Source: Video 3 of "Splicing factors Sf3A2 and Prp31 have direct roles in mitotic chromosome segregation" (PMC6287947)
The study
The authors use RNAi to deplete proteins known as pre-mRNA splicing factors, including Prp31, from cultured Drosophila S2 cells, and examine cell division in fixed and living cells. They ask whether these proteins matter for mitosis and, if so, whether through splicing or more directly.

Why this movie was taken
It is the live recording of an S2 cell treated with double-stranded RNA against Prp31, to be compared with a mock-treated control cell and a cell depleted of another splicing factor, Sf3A2, filmed in separate movies. The cells express histone-GFP (green, marks chromosomes) and mCherry-tubulin (red, marks microtubules). Single panel; each frame is a maximum-intensity projection of eight spinning-disk confocal sections 1 µm apart, taken every 2 min. The printed clock is h:min:s from the start of imaging and runs from 00:00:00 to 03:46:09. No scale bar is visible in the first and last frames.

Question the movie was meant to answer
How do the chromosomes and microtubules behave over time in a cell depleted of Prp31, and does this differ from a control cell?

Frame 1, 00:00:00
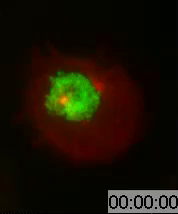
This S2 cell is probably in prophase, with its chromosomes condensing and its centrosomes already apart, but it has not yet built a spindle. Histone-GFP shows clumpy, granular chromatin still packed into a rounded, off-centre nuclear territory; the darker hollow within it may be the nucleolus. mCherry-tubulin concentrates in two foci, one at the nuclear edge and one overlapping the chromatin. They are most likely centrosomes on the nuclear surface, since the projection would superimpose one lying above or below the nucleus. The remaining tubulin is diffuse through the cytoplasm, with no bundles among the chromosomes. The envelope is unlabelled, so its integrity is inferred from the compact chromatin outline.

In dividing S2 cells generally, microtubules grow from centrosomes and also from around chromosomes and kinetochores. Kinetochores capture them, forming the k-fibres that align chromosomes, and once all are properly attached the spindle checkpoint releases anaphase, usually well within an hour or so of envelope breakdown.

Prp31 is a spliceosome component, so its depletion could disturb mitosis through faulty transcripts or through a direct role at the spindle. The movie can show which step fails (spindle assembly, alignment or anaphase), but cannot alone separate these explanations.

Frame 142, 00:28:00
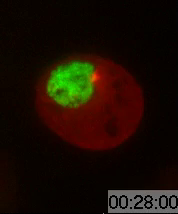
The cell rounds up while staying in prophase: its centrosomes move around the nucleus, but no spindle forms. The spread, spiky outline of the start retracts into a smooth, nearly circular one by 28 minutes, with about a fifth less projected area. This is mitotic rounding, which in other cells depends on cortical actomyosin.

The tubulin focus that overlapped the chromatin shifts to the nuclear edge and, by about 18–22 minutes, sits roughly opposite its partner, with the chromatin indented beside it. This supports the earlier reading of two centrosomes on the nuclear surface, probably positioned by dynein and microtubule forces, although nuclear rotation could contribute.

At 28 minutes only one focus is clear. The other has probably moved above or below the chromatin or out of the imaged sections; loss of its microtubules is also possible.

Histone-GFP still marks a granular, rounded mass, now closer to the cortex, without distinct chromosome arms. mCherry-tubulin over it stays at about half the level of the nearby cytoplasm, so the envelope is probably still a barrier. This looks like slow prophase progression, but without the control it cannot yet be attributed to Prp31 loss, and nothing here tests k-fibre formation or alignment.

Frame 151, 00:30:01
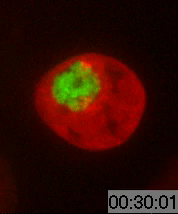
The nucleus changes shape within two minutes, but its envelope still holds tubulin out and the cell has no spindle. Histone-GFP shows the rounded chromatin mass becoming lobed and drawing slightly away from the cortex, with a dark hollow now near its centre. Forces from centrosomal microtubules on the nucleus, or rotation of the nucleus, could do this.

mCherry-tubulin now concentrates at two patches overlapping the chromatin, at well-separated sites on its margin. These are probably the two centrosomes, so the second was more likely hidden than stripped of its microtubules at 28 minutes. No bundles cross the chromatin, and tubulin over the nucleus remains a little under half the level of the surrounding cytoplasm, unchanged from 28 minutes. Loosening of the envelope therefore looks unlikely as the cause of the new shape.

The tubulin rise across the cytoplasm is probably a display rescaling, since neighbouring cells and background brighten too; it also makes the two foci look broad and dim, and is not evidence of microtubule disassembly.

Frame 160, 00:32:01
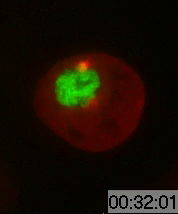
The cell remains in prophase and compacts its chromatin further. Histone-GFP withdraws from the lobes beside both centrosomes into a mass about 15% smaller in area, with thicker, cord-like strands around the hollow, which fits continued condensation.

mCherry-tubulin forms a compact, intense focus just outside one side of the chromatin and a weaker one at the opposite margin. Their contrast against the cytoplasm has only returned to the level seen through most of the first 28 minutes, now that the display scaling is restored, so it gives no evidence of new centrosome maturation. The inequality could mean one centrosome nucleates less, or lies partly outside the sections.

Tubulin over the nucleus stays near 40% of the surrounding cytoplasm and no bundles enter the chromatin, so the envelope is probably still closed. Some histone signal overlaps the brighter focus, perhaps a chromosome segment near that pole. Kinetochore capture has not begun, so k-fibre formation remains untested.

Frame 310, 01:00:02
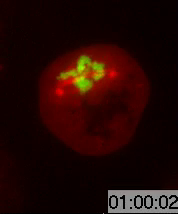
The cell enters prometaphase and builds a young bipolar spindle from both centrosomes, but its chromosomes are not aligned. Until 44 minutes mCherry-tubulin is held out of the nucleus; between 46 and 48 minutes it rises there to the cytoplasmic level, so the envelope opens then. S2 mitosis is semi-closed, with fenestrations admitting microtubules before the membranes disperse (PMC6003134). Histone-GFP opens into separate thick clumps and arms by 50–52 minutes. The weaker centrosome had matched its partner by about 36 minutes, arguing against a lasting nucleation defect.

The chromosomes then draw together between the centrosomes, which move about one and a half times farther apart from 52 to 60 minutes, as antiparallel sliding or cortical pulling could do. Tubulin fills the region between the chromosomes by 56 minutes, and by 60 minutes bundles span the chromosomes between the two centrosomes, with the strongest running toward one pole. Chromosome arms point toward both poles. Some of these bundles may be k-fibres, but about 13 minutes after envelope opening this could be normal early assembly.

Meanwhile a patchy, tubulin-poor region appears in the cytoplasm away from the spindle and enlarges by 60 minutes.

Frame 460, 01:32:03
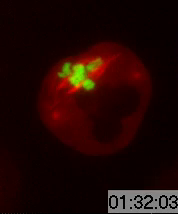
The cell completes a bipolar spindle connected to both centrosomes, then loses those connections, and no metaphase plate forms. At 62–64 minutes mCherry-tubulin bundles cross the chromosomes and reach, or nearly reach, the centrosomes at both ends. A gap opens at one pole from 66 minutes; the other stays close until about 74–80 minutes, and by 92 minutes both centrosomes lie well clear of the bundle ends and off their axis. The defect is thus better described as failing to hold the centrosomes than as never linking to them.

The centrosomes end roughly 1.7 times as far apart as at 60 minutes. The early part of this, while bundles still spanned them, could include antiparallel sliding; the later drift fits cortical pulling on astral microtubules with weak anchoring to k-fibres. Their fading could reflect lost nucleation, bleaching or depth.

Histone-GFP shows the chromosomes regrouping into a clump with outlying pieces on several sides, and no sister separation about 45 minutes after envelope opening. Chromosome-driven nucleation probably maintains the bundles, while poor or unstable kinetochore attachment would explain the misalignment and could keep the checkpoint active. Neither is shown directly.

The tubulin-excluding region grows into one large compartment, from about 14% to 22% of the cell's projected area, beside the spindle.

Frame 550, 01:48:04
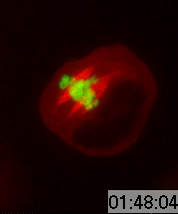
The cell pulls its chromosomes closer to a plate without rebuilding a focused bipolar spindle. Histone-GFP shows the arm that pointed along the bundle axis shortening into the main mass by about 1:44. The chromosomes now lie roughly across the bundles, though pieces still protrude, especially toward the nearby cortex. mCherry-tubulin bundles flank this mass on both sides and become shorter and thicker. They are probably k-fibres, so some kinetochores are likely attached, which weakens a general attachment failure.

The bundles on one side nearly converge at 1:34–1:36, then splay apart, consistent with poor minus-end focusing, normally aided by dynein and Ncd. The centrosomes stay detached near the cortex, and neither is clear at 1:48; they may have left the imaged depth or lost microtubules.

A growing compartment that excludes tubulin, probably a vacuole, may crowd the spindle. Sisters remain together roughly an hour after probable envelope breakdown, consistent with continued checkpoint activity.

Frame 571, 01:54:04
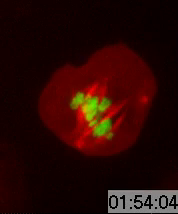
The cell relocates its whole spindle into space freed by the shrinking, probably vacuolar, compartment, and its chromosomes spread apart without entering anaphase. Tubulin fills the excluded region progressively from 1:50 and fully by 1:54, so the compartment probably emptied or left the imaged depth. The biggest spindle shift comes in the last two minutes, which supports the earlier idea of crowding. The cortex indents on the side the spindle leaves; this is one-sided and without sister separation, so probably volume redistribution rather than a cleavage furrow.

Histone-GFP resolves into several clumps spread across the bundle axis, a loosening of the plate rather than poleward movement.

Both centrosomes reappear as mCherry-tubulin foci, one at 1:50 and the other by 1:52, so hidden depth now explains their absence better than lost nucleation. By 1:54 some bundles lengthen and extend toward one of them, perhaps reconnecting, though projection could create this overlap. The other stays detached near the cortex, so pole focusing remains defective.

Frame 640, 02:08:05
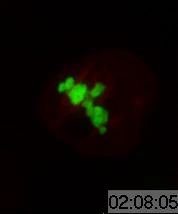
The cell lengthens its k-fibres and focuses one pole, but the other stays splayed and anaphase does not begin. From 1:54 to 2:04 the mCherry-tubulin bundles grow longer and, on the side nearest the reconnecting centrosome, gather toward a common point. This supports my tentative reconnection. On the opposite side, two bundles briefly meet at a tip well away from the detached centrosome, while the others stay spread, so minus-end gathering is happening there without a centrosome. Bundles flank several chromosome clumps on both sides, suggesting bipolar attachment of some chromosomes.

By 2:08 a tubulin-excluding compartment has returned where the focused pole had been, and histone-GFP has shifted away from it, still in clumps strung across the spindle. This strengthens the crowding explanation. Cortical indentations come and go, consistent with shape fluctuation rather than cytokinesis.

The overall tubulin drop at 2:08 is probably display scaling, since the clock panel also dims, so it does not show spindle disassembly. Sisters remain unseparated about 80 minutes after probable envelope breakdown.

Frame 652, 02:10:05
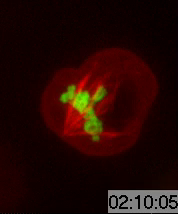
The spindle keeps one tightly focused pole, while its other half stays splayed and the chromosomes stay in prometaphase-like disorder. With tubulin contrast restored, mCherry-tubulin marks robust k-fibre-like bundles converging to a sharp apex near the cortex. On the opposite side they run nearly parallel and end without a common point. This supports display scaling rather than disassembly at 2:08, since the background and clock panel brighten too. Gathering of minus ends therefore works at one pole but not the other. No distinct centrosome stands out at the apex, and the detached one is no longer clear.

The tubulin-excluding compartment beside the focused pole is gone, while a similar region appears on the opposite side of the spindle. The chromosomes, especially the clump nearest the vacated space, shift into it, again consistent with crowding. One bundle runs from the apex past this clump toward the far cortex, perhaps an interpolar bundle or two overlapping k-fibres.

Histone-GFP shows the same chain of clumps, without sister separation.

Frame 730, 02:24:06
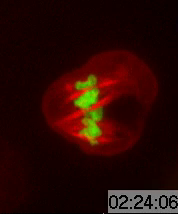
The cell brings its chromosomes into its best metaphase-like alignment so far, yet anaphase does not begin. Mainly between 2:14 and 2:20, the spindle turns and the chromosome that had stretched along a bundle draws into line. Histone-GFP then marks an uneven row of clumps across the spindle, flanked on both sides by mCherry-tubulin bundles. This strengthens the case that many kinetochores are bioriented on working k-fibres, although tilt could make the plate look straighter.

The k-fibres converge near one cortex until 2:22, but by 2:24 that pole loosens, so its focusing appears unstable. A probable centrosome reappears beside the end of the plate, well away from the apex, so my earlier centrosome reconnection was at best temporary. On the other side, bundles splay around the enlarging tubulin-excluding compartment, which may obstruct pole convergence.

Sisters remain together over 90 minutes after probable envelope breakdown. A few poorly attached kinetochores could be sustaining the checkpoint, but this is not shown.

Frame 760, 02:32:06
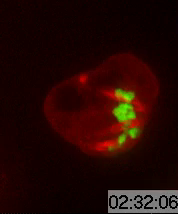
The spindle swaps which pole is focused, then is displaced to one cortex within two minutes, and its chromosome row breaks up without anaphase. Once tubulin fills most of the excluded compartment by 2:26, k-fibres on that side lengthen and converge at the cortex by 2:28, where a small mCherry-tubulin focus, perhaps the second centrosome, had appeared. This fits obstruction of that pole by the compartment. The opposite half stays splayed; a compartment lies beside it at 2:28 and again at 2:32 but is not clear at 2:30, so crowding can contribute there too, and weak minus-end gathering remains likely without being separable from it.

The other centrosome moves from near a bundle end to the cortex by 2:30 and stays there as the spindle shifts away, showing little mechanical coupling to the k-fibres.

At 2:32 the visible bundles are shorter, and histone-GFP marks a curved, fragmented row along the cortex. The visible histone signal also falls by about a third, mostly from one end of the row, so the spindle is probably tilting and carrying some chromosomes out of the imaged depth. The clumps that remain shift together rather than toward two poles, so the metaphase-like alignment was lost without segregation.

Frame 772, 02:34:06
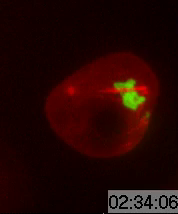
The spindle is displaced again within two minutes, and many chromosomes leave view; no anaphase is visible among those that remain. A tubulin-excluding compartment now lies where the splayed bundles ran, and the one near the centrosome has gone, so it either moved or was replaced. Histone-GFP marks a compact two-lobed mass away from it, with only a faint piece left at the cortex beside dim tubulin. The visible histone signal is about half that of 2:30, and the two lobes match the bar and large clump from one end of the earlier row. The rest has therefore most likely been carried beyond the imaged depth, as rolling of the spindle or pushing by the compartment could do, rather than merging into this mass. The loss of most bundles probably has the same cause, so it does not establish depolymerisation.

One robust mCherry-tubulin bundle persists, passing between the chromosome lobes and extending on both sides. It could be a pair of sister k-fibres or an interpolar bundle. It points roughly toward the centrosome, which has moved slightly inward from the cortex, but a clear gap remains, so alignment has not restored attachment. The cortical indentation beside that centrosome has smoothed out, again favouring shape fluctuation over cytokinesis.

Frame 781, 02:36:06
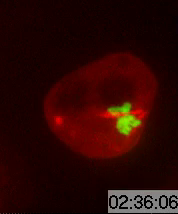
The cell's contents shift together into space freed by the tubulin-excluding compartment, and the visible chromosomes stay unseparated about 110 minutes after envelope opening. Tubulin fills the region beside the chromosomes where the compartment lay, and new excluded regions appear on their opposite side. Histone-GFP keeps its two-lobed form, so the mass is carried rather than reorganised; the visible signal is still only about half that of 2:30, so many chromosomes remain outside the imaged depth. The detached centrosome moves in much the same direction, about a third farther than the chromosomes. This argues against simple in-plane rotation and fits bulk cytoplasmic displacement or rolling of the cell contents. It is not evidence of renewed coupling, and its gap to the bundle widens slightly.

The mCherry-tubulin bundle travels with the chromosomes, suggesting firm attachment. On the side near the cortex it now resolves into at least two diverging strands, so the single bundle seen at 2:34 probably contained several k-fibres, still without a focused pole. The faint chromatin piece at the cortex is no longer visible, and has probably followed the others out of depth.

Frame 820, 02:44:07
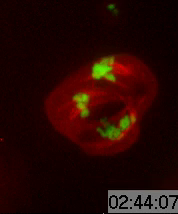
The chromosomes scatter into separate groups, each with its own microtubule bundles, but this is probably not anaphase. Histone-GFP gains a second large mass near the cortex between 2:38 and 2:40. The total visible signal roughly doubles from 2:36 to 2:42 while the first mass barely changes, so the second was not split from it and most likely returned from beyond the imaged depth.

The groups then part quickly, chiefly after 2:40, and by 2:44 three clumps surround an enlarged tubulin-excluding compartment. They separate roughly across the k-fibre-like bundles, not along them, and through 2:42 bundles flank both masses on each side. That fits a spindle pushed apart laterally around the compartment, with weak cross-linking between its k-fibres probably making it easy to split.

Both centrosomes appear at 2:38. One lies close to a bundle end but separated by a small gap, and the other is farther from the opposite end; only the first is still clear at 2:42, and by 2:44 neither is. The cortical indentation is one-sided, so cytokinesis is not established.

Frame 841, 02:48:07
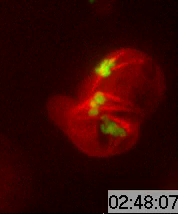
The cell draws two of its three chromosome groups closer together, which supports lateral splitting rather than anaphase. The central tubulin-excluding compartment narrows through 2:48, and the middle and lower histone-GFP clumps close about a quarter of their gap as a loose chain re-forms across the bundles; the upper group keeps its distance. The lower group looks smaller but also dims by nearly half, so it is probably tilting or slipping out of the imaged depth rather than compacting.

mCherry-tubulin shows the middle clump flanked by long bundles on both sides, so its k-fibres remain robust about two hours after envelope opening. By 2:48 a bundle from the upper group runs toward the place where the middle clump's bundles gather, suggesting a shared pole there. The opposite ends stay spread. A probable centrosome appears near, but separate from, the upper bundles at 2:46 and is not clear at 2:48.

The cortex bulges beside the gathering pole from 2:46, and its notch deepens by 2:48. The indentations lie near bundle ends rather than at the chromosome-bearing equator, favouring blebbing or shape change over cytokinesis.

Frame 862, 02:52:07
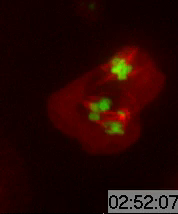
The spindle splits again: the shared pole suggested at 2:48 does not hold, and each chromosome group keeps its own microtubules about two hours after probable envelope breakdown. At 2:50 a bundle still runs from the upper group toward the middle clump, but by 2:52 a tubulin-poor region lies between them and the link is mostly gone. Histone-GFP shows the upper group fanning into several clumps, then tightening, with mCherry-tubulin bundles on opposite sides. The middle and lower bundles look shorter, through tilt or real shortening. A small chromatin piece separates from the lower group beside bright tubulin at the bundle ends, perhaps a mono-oriented chromosome.

A compact tubulin focus, probably a centrosome, appears at 2:50 away from all the bundles and is not clear at 2:52.

The cortex pinches from both sides at 2:50, resembling a furrow more than my one-sided description allowed, but one notch smooths out by 2:52. This favours transient cortical contraction over completed cytokinesis.

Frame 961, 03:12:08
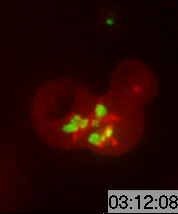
The cell's cortex constricts into lobes that come and go without an orderly anaphase, and a centrosome ends in one lobe while the visible chromosomes stay elsewhere, about 145 minutes after envelope opening. The outline is smooth at 3:00–3:02, a deep notch isolates the lobe at 3:04, relaxes by 3:06, then returns by 3:08 and is deeper at 3:12. Because this lobe contains a clear mCherry-tubulin focus but no visible chromatin, it resembles blebbing or misplaced contractility more than normal cytokinesis.

The upper chromosome group leaves view by 2:58, halving the visible histone signal. A blurred patch appears near the far cortex at 3:04, and by 3:06 the signal has doubled again, so the extra clumps probably came back into the imaged depth rather than splitting from those in view. The groups are then spread around a tubulin-excluding compartment that shrinks at 3:06 and re-expands. At 3:00 two centrosome-like foci lie clear of the bundles.

Bundles stay beside the chromosomes but become shorter and more disordered by 3:12. Small chromatin pieces lie among them. They could be small fourth chromosomes, misaligned chromosomes or sisters separated by cohesion fatigue, known from prolonged metaphase arrest in human cells (PMC3149067); the frames cannot distinguish these.

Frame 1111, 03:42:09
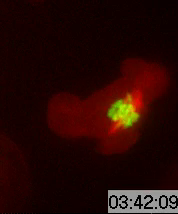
The cell gathers its scattered visible chromosomes back into one spindle yet still does not enter anaphase, almost three hours after envelope opening. The large tubulin-excluding compartment is gone by 3:16, and the histone-GFP clumps then draw together, forming an irregular plate-like mass by 3:26–3:36. mCherry-tubulin bundles, still splayed on one side at 3:16, converge into tapered poles on both sides by 3:24–3:26. One centrosome remains apart in its lobe at 3:22, and again beside but separate from a tapered pole at 3:28 and 3:38, so at least some minus-end gathering probably occurs without it. The focusing defect therefore looks unstable rather than absolute, with crowding contributing.

A small chromatin piece near one pole at 3:26 is no longer separate by 3:32. Together with the regrouping, this weakens the case for widespread cohesion fatigue. By 3:42 the chromosomes form a rounder mass and the bundles look shorter, through spindle shortening or tilt.

The cortex stays lobed throughout, forming three changing lobes around the undivided chromosomes. The constrictions shift and loosen without passing between separated chromosome sets, which I read as blebbing-like contractility rather than cytokinesis.

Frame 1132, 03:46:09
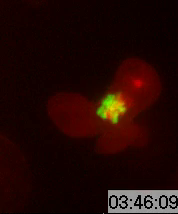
The cell ends the recording still arrested in a prometaphase-like state, about three hours after envelope opening. Histone-GFP marks one knobbly, undivided mass that shifts to the junction of the three lobes. The constrictions tighten from 3:42 to 3:44, only back to their width at about 3:40, and the lobes stay broadly joined. They surround the mass without partitioning it, which again favours misplaced contractility over cytokinesis.

Both tapered mCherry-tubulin poles are largely lost by 3:44–3:46, when most remaining spindle tubulin overlaps the chromosomes. The spindle may have tilted toward an end-on view, or its k-fibres may have shortened; the projection cannot separate these. A compact tubulin focus, probably a centrosome re-entering the imaged depth, appears in one lobe at 3:44 and remains clearly apart from the chromosomes.

Overall, this cell forms k-fibre-like bundles and at first a spindle joined to both centrosomes, but its poles then focus unstably, its centrosomes detach and its alignment does not last. Sustained checkpoint activity is the likely cause of arrest. Attributing this to Prp31 loss rests on comparison with control cells, and a direct role versus faulty splicing remains untested here.

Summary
Chromosomes align when kinetochores attach to k-fibres from opposite poles; complete attachment then lets the spindle checkpoint release anaphase. This cell rounded up in prophase, and its nuclear envelope opened at 46–48 minutes, when mCherry-tubulin entered the nucleus. By 1:02–1:04 it had a bipolar spindle joined to both centrosomes. The centrosomes then came away, first at one pole and then at the other, and by 1:32 k-fibre-like bundles flanked the chromosomes without them and no plate had formed.

The cell then cycled between partial order and collapse. Individual poles focused and splayed again, and the chromosomes formed an uneven row by 2:24 that broke up by 2:32. At 2:34–2:36, and again around 2:58–3:04, about half the visible chromatin was missing, probably beyond the imaged depth, so some apparent scattering and regrouping is chromosomes leaving and re-entering view. Tubulin-excluding compartments grew and shrank beside the spindle, probably pushing it around. At 2:44 three chromosome groups lay separated mainly across their bundles, which argues against anaphase. They regrouped around tapered poles by 3:24–3:36. By 3:46, about three hours after envelope opening, one undivided mass sat between three cortical lobes, consistent with sustained checkpoint activity.

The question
In this cell the chromosomes never hold a stable plate and no orderly anaphase is visible (1:32, 2:24, 2:44, 3:46). Its microtubules do form k-fibre-like bundles, so the failure is not a complete loss of k-fibres. Their pole focusing and links to centrosomes are unstable, while tilt and the projection limit length readings. Whether attachments are defective is inferred, because kinetochores are unlabelled.

The mock-treated cell of the companion movie differs clearly: it aligned its chromosomes on a dense, tapered spindle within about 10 minutes of envelope opening and entered anaphase after roughly 50–55 minutes, whereas this cell was still undivided after about 180. The Sf3A2-depleted cell also failed to enter anaphase in over four hours but kept a better plate for much of that time. In the study's Ndc80-depleted cell the chromosomes scattered without obvious paired bundles, unlike here. Each comparison is one cell, and none separates direct from splicing effects.

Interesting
1. The centrosomes start attached (1:04) and separate from the k-fibres (1:32), and one still has a strong tubulin focus at 3:46. Separation is well supported, but not unique: the Sf3A2-depleted cell has a detached centrosome, and one centrosome sits slightly off its pole in the control. Loss of the minus-end protein Asp gives unfocused poles and detached centrosomes in S2 cells (PMC10047693), so reduced Asp, dynein or Ncd function is a reasonable guess. Measuring these proteins, and rescuing with splicing-resistant cDNAs, would test it.

2. Tubulin-excluding compartments appear to displace and split the spindle (2:24, 2:44). The association recurs, so I am moderately confident of mechanical crowding, but cause and effect could be reversed. No comparable compartment is obvious in the control or Sf3A2 movie, though smaller ones occur in the Ndc80 cell. Membrane or fluid-phase dyes, with many mock-treated cells and cells arrested by other means, would show what they are and whether Prp31 loss matters.

3. The cortex forms deep, changing lobes around undivided chromosomes (3:04–3:46). The lobing is clear; its cause is uncertain and could be misplaced contractility, slippage out of mitosis or dying. Myosin II, cyclin B and caspase reporters in longer movies would distinguish these.

